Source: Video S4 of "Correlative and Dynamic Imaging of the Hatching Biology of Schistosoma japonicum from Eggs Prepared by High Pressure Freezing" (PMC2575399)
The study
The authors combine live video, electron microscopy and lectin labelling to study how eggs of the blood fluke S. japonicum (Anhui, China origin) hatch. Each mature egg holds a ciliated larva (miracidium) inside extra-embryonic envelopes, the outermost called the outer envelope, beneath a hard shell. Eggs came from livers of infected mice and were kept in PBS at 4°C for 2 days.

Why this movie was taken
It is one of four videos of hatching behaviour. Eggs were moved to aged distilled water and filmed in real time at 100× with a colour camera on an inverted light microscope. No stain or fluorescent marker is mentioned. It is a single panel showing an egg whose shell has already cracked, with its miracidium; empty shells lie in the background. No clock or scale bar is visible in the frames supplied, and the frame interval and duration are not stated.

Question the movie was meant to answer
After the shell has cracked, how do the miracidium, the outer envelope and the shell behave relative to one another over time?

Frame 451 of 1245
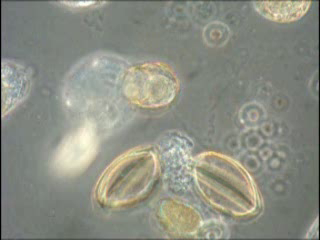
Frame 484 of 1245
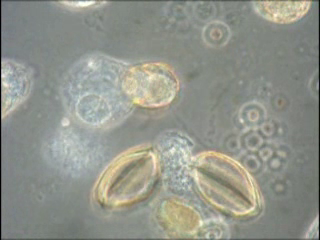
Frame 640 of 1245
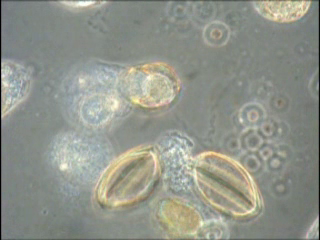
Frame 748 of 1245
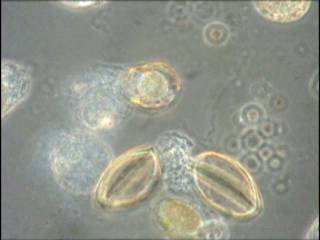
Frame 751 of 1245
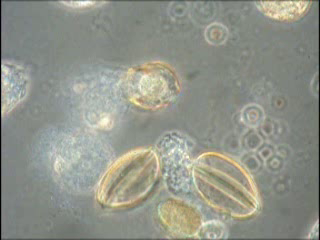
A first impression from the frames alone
The shell mouth may slowly spring shut on the spent envelope after hatching. The notes treat the shell as rigid and unmoved. While the sac is taut (frames 213-448), the shell mouth is open, crossed by a fan of folds. After the breach, and most clearly from about 937, the mouth side of the shell shows a convex, pointed outline reaching slightly farther toward the sac. The envelope there is gathered into short, finger-like pleats. The two older empty shells are also closed spindles with lengthwise bands that could be slit edges. Inference: the shell is an elastic case whose crack is held open by the pressurised envelope and larva. It would then recoil when they are gone, pinching the envelope and trapping the large granular sphere. Focus changes near 748-765 and before 937 could reveal an existing lip, so this is not secure.

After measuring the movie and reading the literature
Fluke eggshell narrows once larva's sac leaves
The "closing" seen late in this movie is mostly a change of focus, but in one sister movie a blood-fluke eggshell narrows to a slit within tens of frames of the larva's sac slipping out, long before the larva is free of that sac.

The reader proposed that after the larva breaks out, the cracked shell slowly springs shut on the slack envelope, citing a pointed lip clear from about frame 937 of Video S4. The decisive tests, a z-stack and puncture of the sac, cannot be run on these files, and elasticity is untested throughout.

The pointed lip is not a movement. It appears at 925-945, in step with an untouched background egg and free spheres, while sharpness jumps and the picture shifts. A brief refocus at 751-757 reached nearly the same plane; the mouth then resembled its late appearance about as much as at frame 931, and the change reversed. In steady focus the measures disagree: a colour-centroid gap drifts down by 0.2-0.55 px per 100 frames over long stretches, though it rises at 500-615, while patch registration sees no closing in 766-924 and 0.4-0.6 px in others. A slight narrowing after the breach is possible, about 3% of wall height. It is not the change that the reader saw.

The wider idea has support from one other shell. In Video S1, the mouth stands open while envelope and larva fill it. At about frame 746 the sac slips out. Rim separation at one level falls from about 20 px to 8 px by frame 761, after which the rims merge. The back wall and lip jump, then creep for hundreds of frames, against a steady background. Larva and sac are still there about a thousand frames later, so escape from the sac cannot be the trigger. That is one of one emptied shell filmed: S3 ends with the mouth still filled and S2 never ruptures. Older empty shells in S1 and S4 also show narrow, banded slits, but their history is unseen.

In S4 the mouth side also narrows before the breach, about 7% in steady focus and 16% overall, the later part across a focus change. This is weak support.

The best reading is a springy split shell propped open by its contents. Rolling is the main rival. A knob on the shell stays on the contour while the rims converge, which argues against a large roll but not a small one. Pinching of the envelope and trapping of the sphere are untested.

The source text never says that the shell closes. Fig. 1C's legend mentions a 'now smaller shell', and Fig. 5C shows a fractured edge rolled into a scroll. The same group's PMC2758302 reports that the shell 'rolls slightly' at the split. Only the timing at sac exit, in one shell, was not found in print; older hatching papers could not be read.

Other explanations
(a) Focus alone makes the late pointed lip in S4: about 90% for that feature. It does not explain S1 at 746-771, where background focus changes little. 
(b) Rolling or tilting shows the S1 mouth more edge-on: about 30% as main cause. For: the mouth line turns and the whole shell shifts about 5 px as the sac leaves; the apparent lengthening (about 63 to 80 px by eye) could be tilt. Against: knob stays on the contour while the rims converge. 
(c) The sac pushes the lips shut from outside: about 10%; the slow tail continues after the sac has separated. 
(d) Deflation at breach triggers closing (reader's version): about 15%. For: a small post-breach centroid drift. Against: S1 closes about a thousand frames before the larva is free; in S4 more narrowing comes before the breach than after. 
(e) Pinching traps the granular sphere in S4: untested; the sphere drifts toward the mouth before 925 and then stays.

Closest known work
PMC2758302 (opened, passages), same group, S. japonicum iron paper: at 'the hatching-induced longitudinal split in the shell' the shell 'rolls slightly', giving multiple layers. Same: in-rolled split edges of a hatched shell. Differs: static specimen, no time course, no trigger. It also says only clean shell remains, unlike S4, where a sphere stays inside. LEFT AS NEW: only the filmed timing, narrowing at sac exit rather than at bursting, in one shell. 
PMC2575399 (source, opened): longitudinal split, 'smaller shell', scroll in Fig. 5C; no closing described. 
PMC4931419 (opened, passages): S. mansoni hatching video; passages found concern larval motion. 
PMC8117633 (search opening only, not opened): cicada hatching line. 
Older hatching papers (Kusel 1970; Xu and Dresden 1990) were not read, so absence in print is uncertain.

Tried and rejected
Colour-threshold mask of the S1 shell merged with sac and background. Radial yellow-edge profiles in S4 jumped between structures. Centroid lip gap before frame 450 was corrupted by the larva in the mouth. S1 inner-lip readings at 701-721 locked on the other rim, and whole-egg segmentation failed. Left background egg as width control was unstable. Automated S1 shell length failed: the dark mask took in the frame border in most frames, so length change rests on the eye. S1 is sampled every fifth frame and frame rate is not stated, so no seconds are given.

